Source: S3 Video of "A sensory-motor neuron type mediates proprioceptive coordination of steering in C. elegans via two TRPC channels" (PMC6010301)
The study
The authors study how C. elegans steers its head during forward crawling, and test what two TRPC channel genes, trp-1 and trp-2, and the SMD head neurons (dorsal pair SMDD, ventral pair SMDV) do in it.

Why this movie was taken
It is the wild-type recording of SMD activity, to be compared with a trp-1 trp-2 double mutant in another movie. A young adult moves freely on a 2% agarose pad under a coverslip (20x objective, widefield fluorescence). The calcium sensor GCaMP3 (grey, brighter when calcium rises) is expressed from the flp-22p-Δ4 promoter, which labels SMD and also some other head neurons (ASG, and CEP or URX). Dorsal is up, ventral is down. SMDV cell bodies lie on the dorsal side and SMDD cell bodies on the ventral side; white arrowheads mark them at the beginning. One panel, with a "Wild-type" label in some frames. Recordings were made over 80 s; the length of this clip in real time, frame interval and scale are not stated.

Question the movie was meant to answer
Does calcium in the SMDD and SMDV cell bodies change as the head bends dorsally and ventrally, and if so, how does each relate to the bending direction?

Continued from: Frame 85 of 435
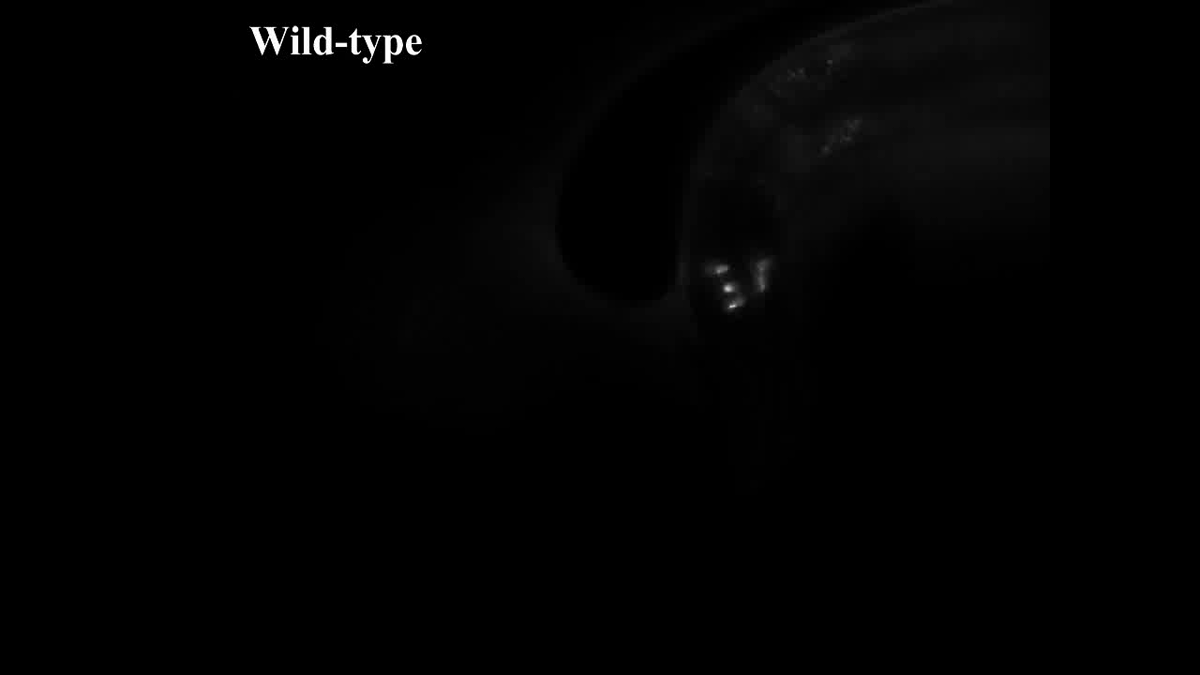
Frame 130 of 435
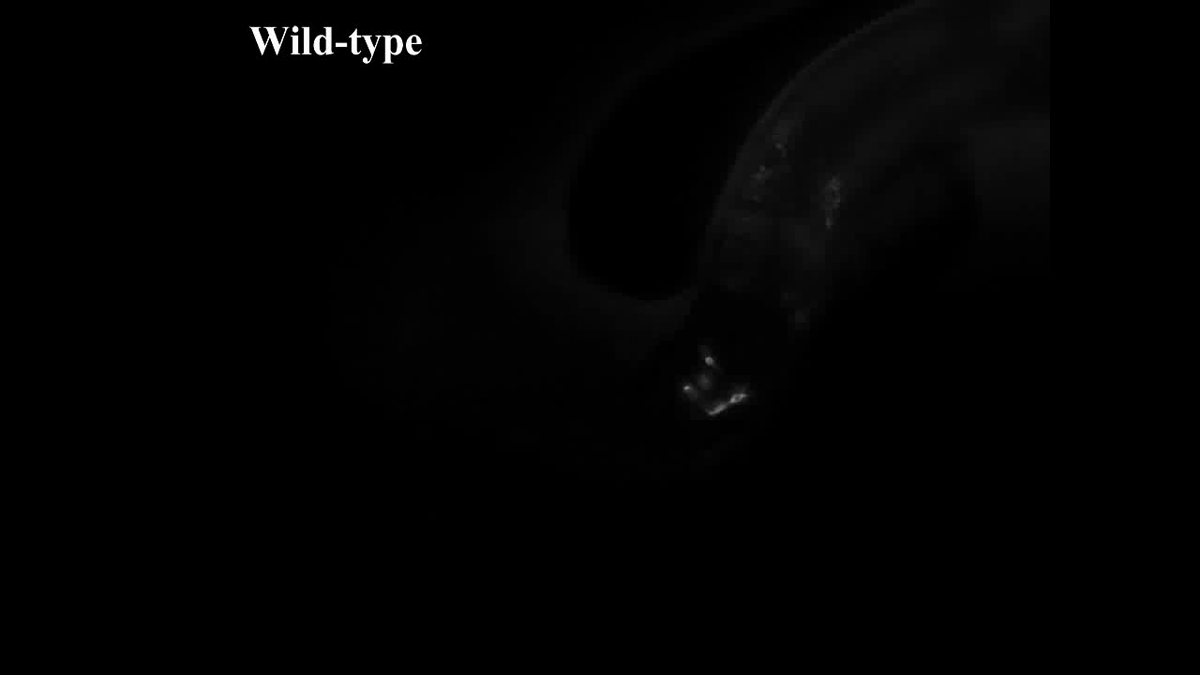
The worm reverses its head bend: the head unwinds from the ventral curl as it crawls forward, then swings its anterior end dorsally, slowly at first and fastest in the last third. Dorsal head muscle is probably now shortening while ventral muscle relaxes.

SMDV loses more than half its GCaMP3 signal during this swing, going from a bright compact soma to a faint, diffuse one. Its neighbours also lose about a third of their overall signal, so bleaching or reduced haze contributes, but the posterior neighbour stays a sharp spot of nearly unchanged peak brightness while the SMDV peak falls to under a third. The SMDV loss therefore exceeds the shared one, although SMDV alone could still have left focus. SMDD moves the other way: a ring-like soma becomes recognisable at the posterior end of the ventral group and brightens by about a quarter, starting once the head has begun to straighten.

The balance has reversed with bend direction, which a fixed expression difference alone cannot explain. SMDV falls below its neighbour's level during the first straightening, before the fast dorsal swing. That is too close in time to separate motor drive from feedback.

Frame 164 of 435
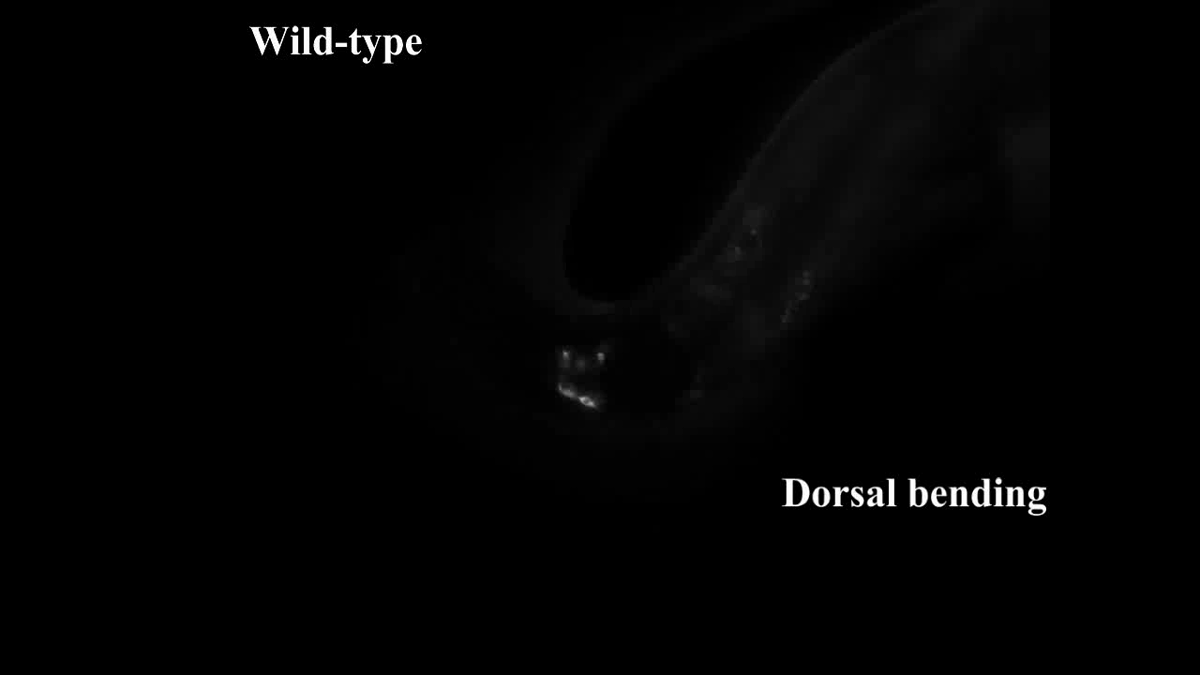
The worm deepens its dorsal head bend as it crawls forward, and the authors' caption now names this phase. The ventral group rotates steadily until its anterior end points dorsally, while the dorsal edge of the neck becomes concave, so dorsal muscle is probably still shortening. The head shifts fastest around the middle of the interval, while rotation continues throughout.

SMDD brightens by about 30% as the dorsal bend grows. Its rounded soma shows a dimmer centre, as expected if GCaMP3 is largely excluded from a nucleus, which strengthens the identification. Signal summed over the soma and its blur rises too, so sharper focus alone is an unlikely cause. SMDV stays faint and diffuse, losing a little more, between two sharper neighbours. The anterior neighbour flares briefly in mid-swing and fades again, which could be its own activity or a passage through focus, so it is not a steady reference.

SMDD calcium is therefore probably rising while its dorsal target muscle contracts, as reported for SMD neurons in other recordings [PMC4854516]. Motor drive and feedback both remain possible. SMDD sends its posterior axon along the dorsal sublateral cord [PMC7704247], so feedback from that process would mean sensing shortening or released tension, not stretch.

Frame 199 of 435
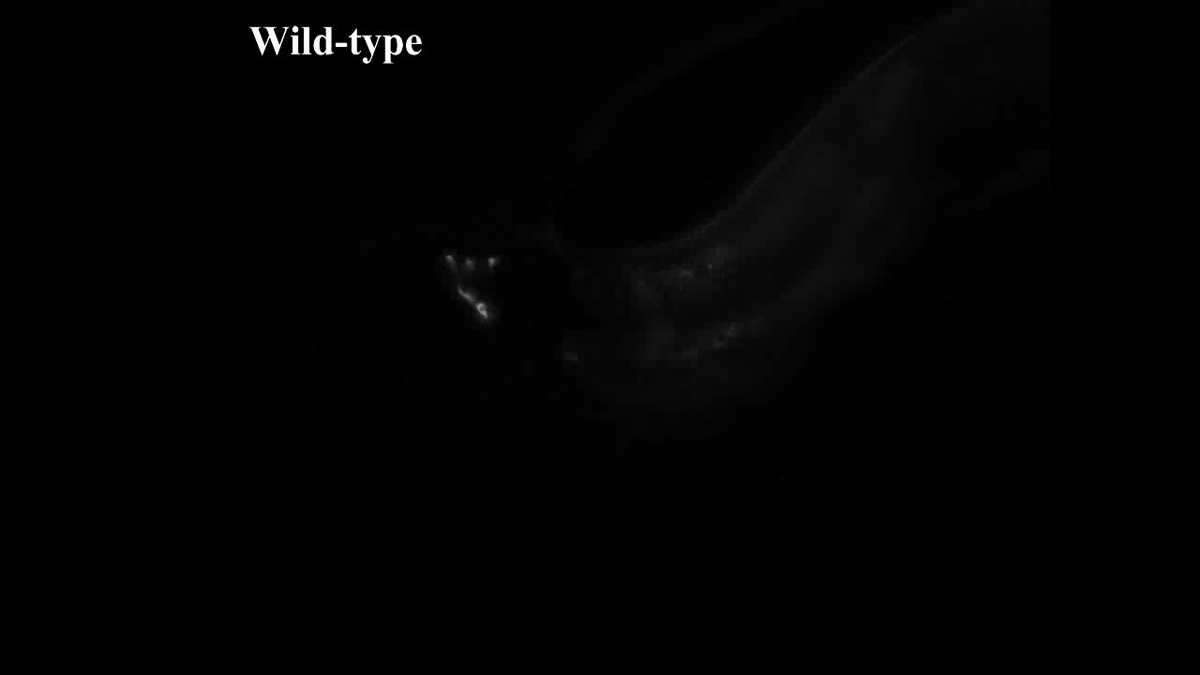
The worm completes its dorsal head bend and begins to unwind it while crawling forward. Through the middle of the interval, the ventral group and dorsal row turn further, carrying their anterior ends dorsally. Both then rotate partly back, so the row is nearly level again as gut granules follow the head around the curve. Dorsal head muscle is probably starting to relax, although the head has not yet bent ventrally.

SMDD, now a distinct ring-like soma, holds its highest signal so far through the peak of the bend and starts to lose it only near the end, after the head has begun to unwind. SMDV is at its lowest through the peak. It then becomes more compact as the rows turn back, with little gain in overall signal until the last frames, and it remains dimmer at its centre than its neighbours.

This could be the start of the opposite switch. SMDV brightening follows the turning point instead of preceding it, so this reversal gives no sign that SMDV calcium starts the swing back, though somatic GCaMP3 may lag calcium in the axon. Sharper focus could also account for part of this small change.

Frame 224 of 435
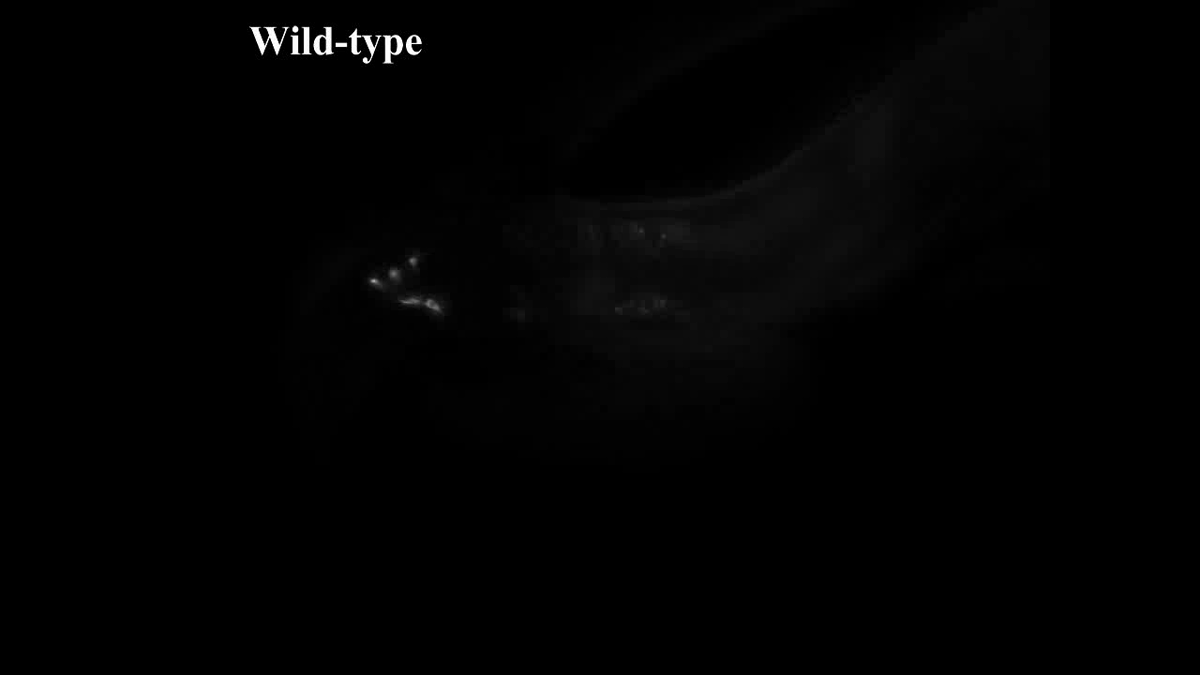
The worm swings its head from dorsal back to ventral as it crawls forward. The dorsal row tilts steadily until its anterior end points ventrally, the ventral group rotates to lie nearly along the body, and the faint head outline now curves ventrally. Behind the head, the body still holds its dorsal bend, so that bend has been left to more posterior segments while ventral head muscle probably begins to shorten.

SMDV regains GCaMP3 signal gradually, by more than half, becoming a fuller, rounder soma. Its posterior neighbour barely changes, so the gain is not simply better focus or illumination, although the anterior neighbour brightens as well. SMDD loses about a sixth of its signal over the same swing but is still the brighter of the two somata.

The two neurons therefore change in opposite directions from the start of this ventral swing. Both shifts run alongside the rotation and are gradual, as expected if somatic calcium and GCaMP3 smooth a faster signal, so the parallel change still fits either motor drive or feedback.

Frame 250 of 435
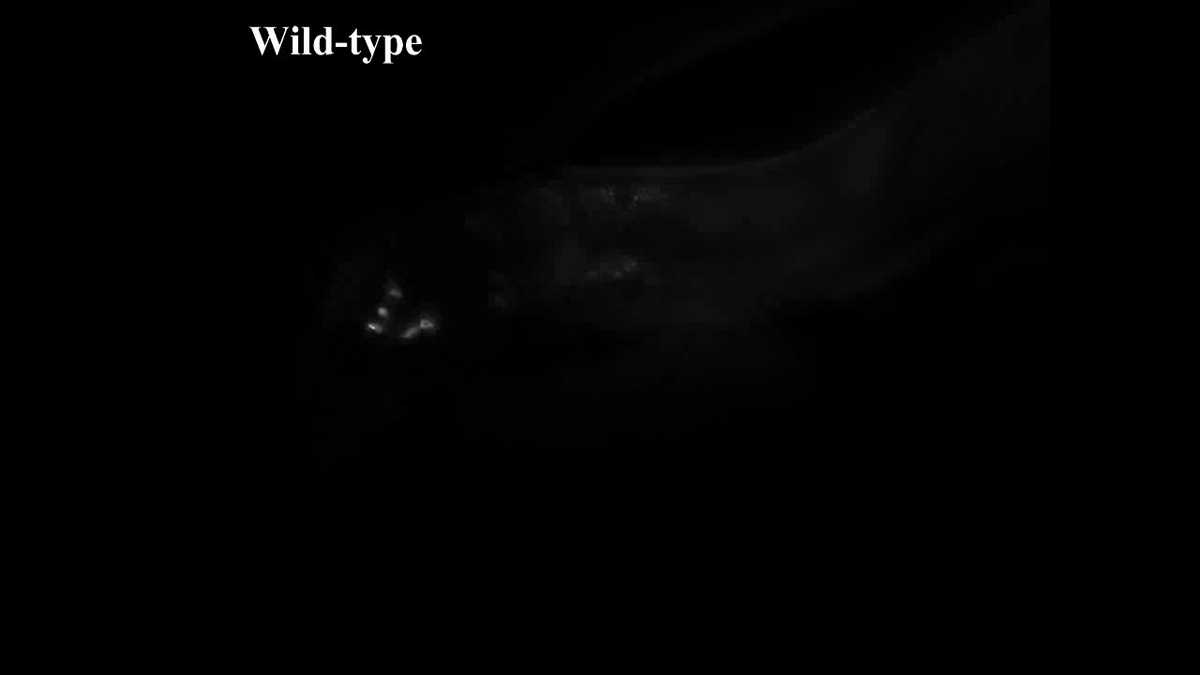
The worm drives its head further into the ventral bend, slowly at first and fastest near the end, probably as ventral head muscle shortens more strongly. The dorsal row tilts steadily until it stands steeply across the body axis, whereas the ventral group turns mainly late, bringing its anterior end ventrally. The gut granules advance a little and shift dorsally as the head moves ventrally, so the bend sharpens between head and trunk.

SMDV rises slightly further, levels off as a compact soma clearly brighter than its posterior neighbour, and has begun to slip back by the end. Its recovery was therefore nearly complete before the fastest part of this swing. That order fits motor drive, although feedback from the early, slow phase could give the same order.

SMDD keeps fading until just before the last frames, down by about a third from its dorsal-bend maximum, then stops falling as the bend becomes deepest. SMDD is thus at a low and SMDV at a high during the ventral swing. The late uptick in SMDD is small and coincides with a shorter, more compact ventral group, so overlap may contribute.

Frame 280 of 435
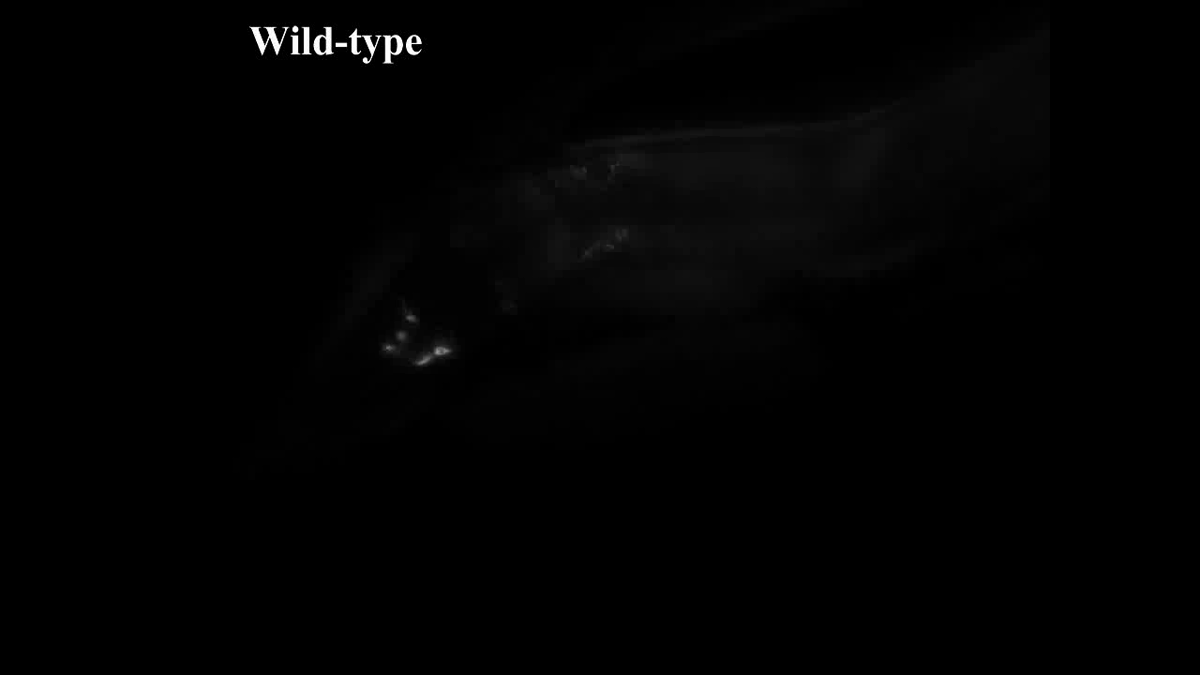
The worm carries its ventral bend backward along the body: the trunk behind the head loses much of its dorsal bend, its gut granules shifting dorsally and a little forward as the head is displaced ventrally. The dorsal row and ventral group hold their orientation for most of the interval while the neck turns to follow them, so the bend between head and trunk roughly halves. Ventral shortening is thus probably spreading to the neck while the head itself stops bending further.

SMDV loses GCaMP3 signal throughout, by more than a quarter, and ends no brighter than its posterior neighbour, which is almost unchanged. SMDD meanwhile gains about a quarter, and the dark centre of its soma, probably the nucleus, becomes clearer. Sharper focus may contribute to the SMDD gain, but it cannot explain the opposite change in SMDV.

Both neurons therefore begin the opposite switch while the head still points ventrally, before it visibly swings dorsally. That order would suit motor drive for the next bend. The easing of head curvature relative to the trunk starts at about the same time, however, so feedback from that change is not excluded.

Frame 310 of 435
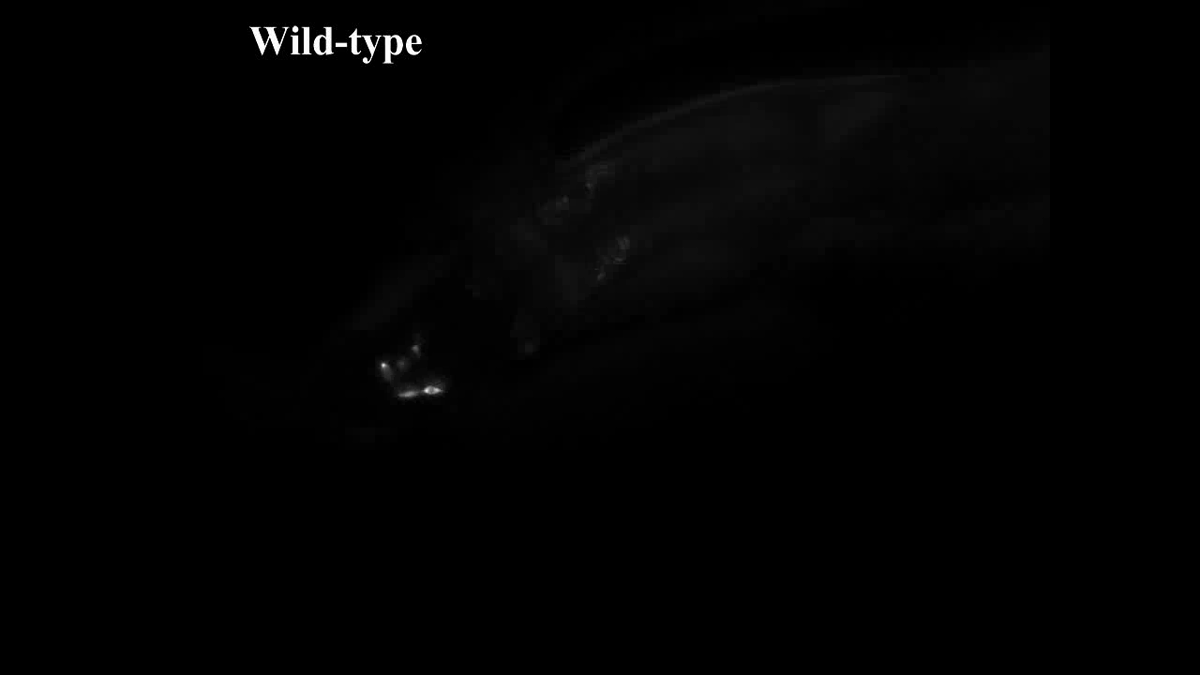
The worm begins unwinding its ventral head bend while the trunk behind takes that bend up. The dorsal row rotates steadily toward level and the ventral group more gradually, mostly near the end, so their anterior ends turn dorsally. Meanwhile the dorsal outline of the trunk arches outward and the gut granules tilt ventrally. Ventral muscle is therefore probably relaxing in the head and shortening further back, the usual backward-travelling wave of forward crawling.

SMDD continues to brighten, gaining almost another quarter and growing crisper, and the sum over the soma and its blur rises as well. SMDV fades gradually to a diffuse spot between sharper neighbours, as in the earlier dorsal swing. The posterior neighbour stays nearly level, so a general change of focus or illumination does not explain either trend, while the anterior neighbour flares at the end.

The switch from SMDV to SMDD therefore started while the head was still held ventrally and carries on through this rotation. That order would suit a motor command shifting to dorsal muscle, but feedback from easing curvature remains possible.

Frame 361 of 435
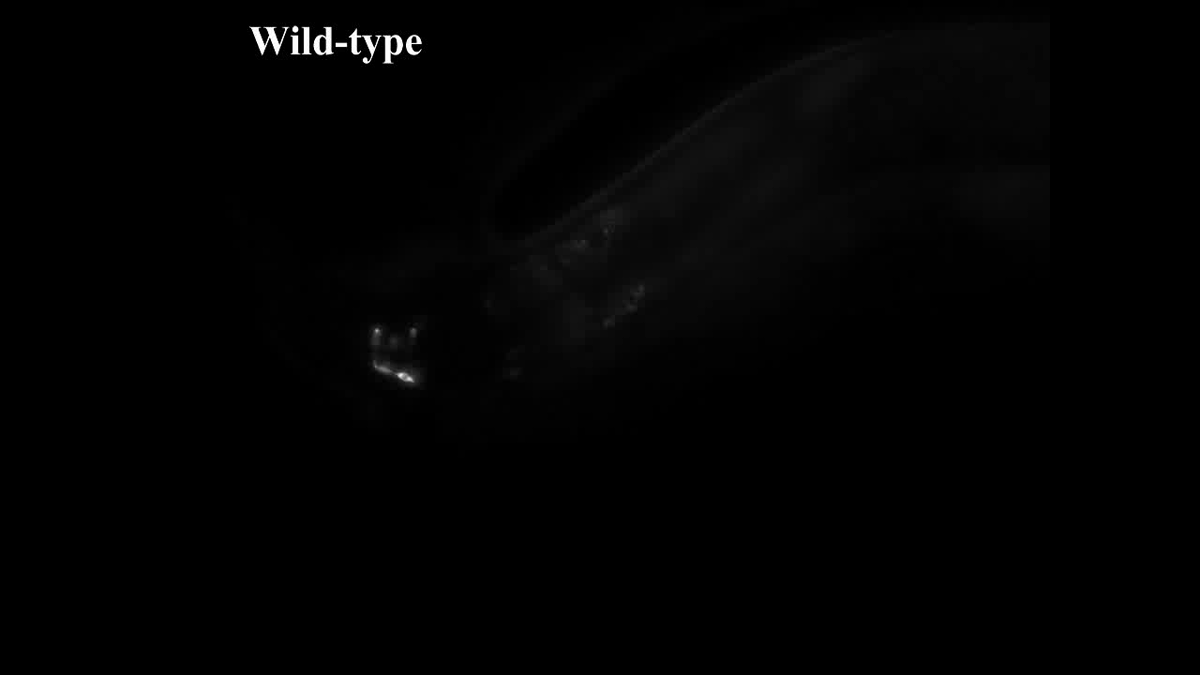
The worm swings its head from ventral back to dorsal while creeping forward, probably as dorsal head muscle shortens. The dorsal row turns toward level, pauses in mid-interval and then completes the turn, while the anterior end of the ventral group comes to point dorsally. Behind them, the neck's dorsal edge becomes concave and gut granules shift ventrally, while the trunk further back still carries the earlier ventral bend, with its dorsal side arched outward.

SMDD climbs to its brightest level in the recording so far, about 80% above its low point in the ventral bend and higher than in the first dorsal bend. Most of this interval's gain comes early, after which it is nearly flat. Its dark centre is still visible, and the strand anterior to it lengthens toward the dorsal row's anterior member, perhaps a nerve-ring process rotating into focus. SMDV stays faint and diffuse between its sharper neighbours, repeating its low state in the first dorsal bend.

Dorsal bending has now accompanied SMDD brightening and SMDV dimming twice. Since both changes began before this swing, the dorsal movement itself cannot have started them, although easing ventral curvature still could have.

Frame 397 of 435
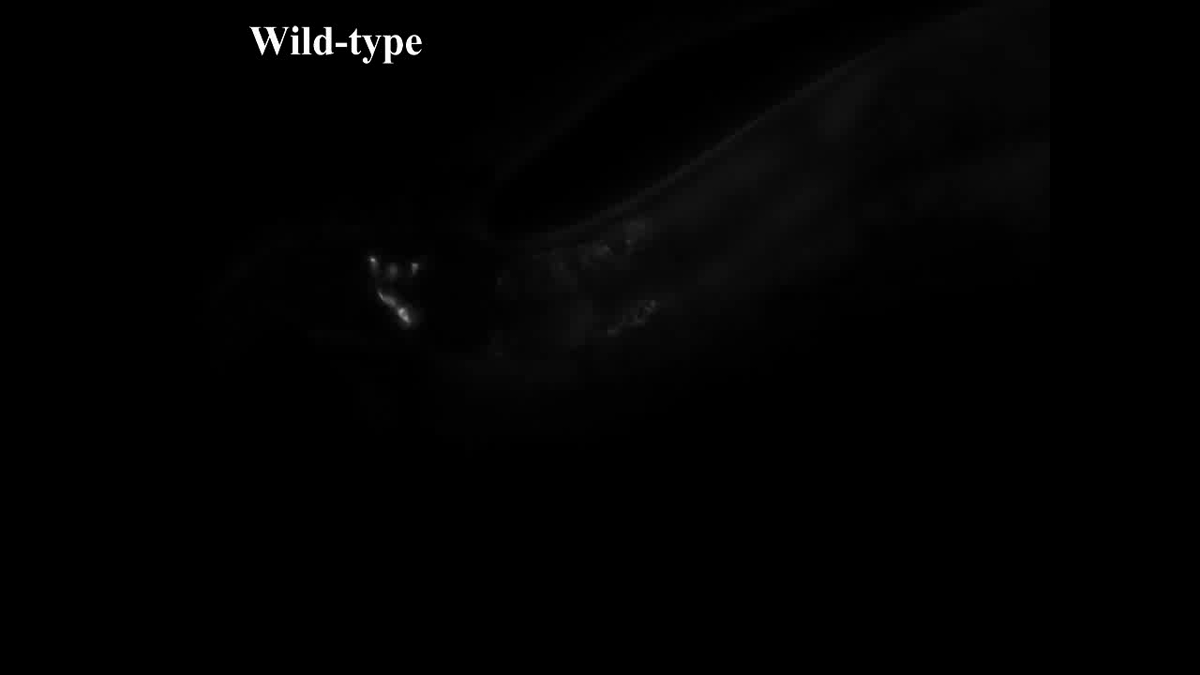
The worm deepens its second dorsal head bend, slowly at first and then with a fast swing, probably as dorsal head muscle shortens further, and the bend starts to ease in the last frames. The ventral group rotates until its anterior end points steeply dorsally, and the head rises relative to the trunk, where the dorsal concavity spreads back along the neck and the earlier ventral bend flattens. The gut granules shift slightly backward, so this swing brings little forward travel.

SMDD remains the brightest soma but loses about a quarter of its signal. The decline begins gently before the fast swing and is steepest during it, while dorsal bending is still increasing. Its strand blurs as well, so tilt or focus probably contributes to the steep part. SMDV remains faint until the bend is close to its deepest, then begins to gain signal, while its posterior neighbour gains less.

SMDD signal therefore does not follow dorsal depth: it is already falling as the bend peaks. In the first dorsal bend SMDD held its level until unwinding had begun, so its timing relative to movement varies, and motor drive and feedback remain unresolved.

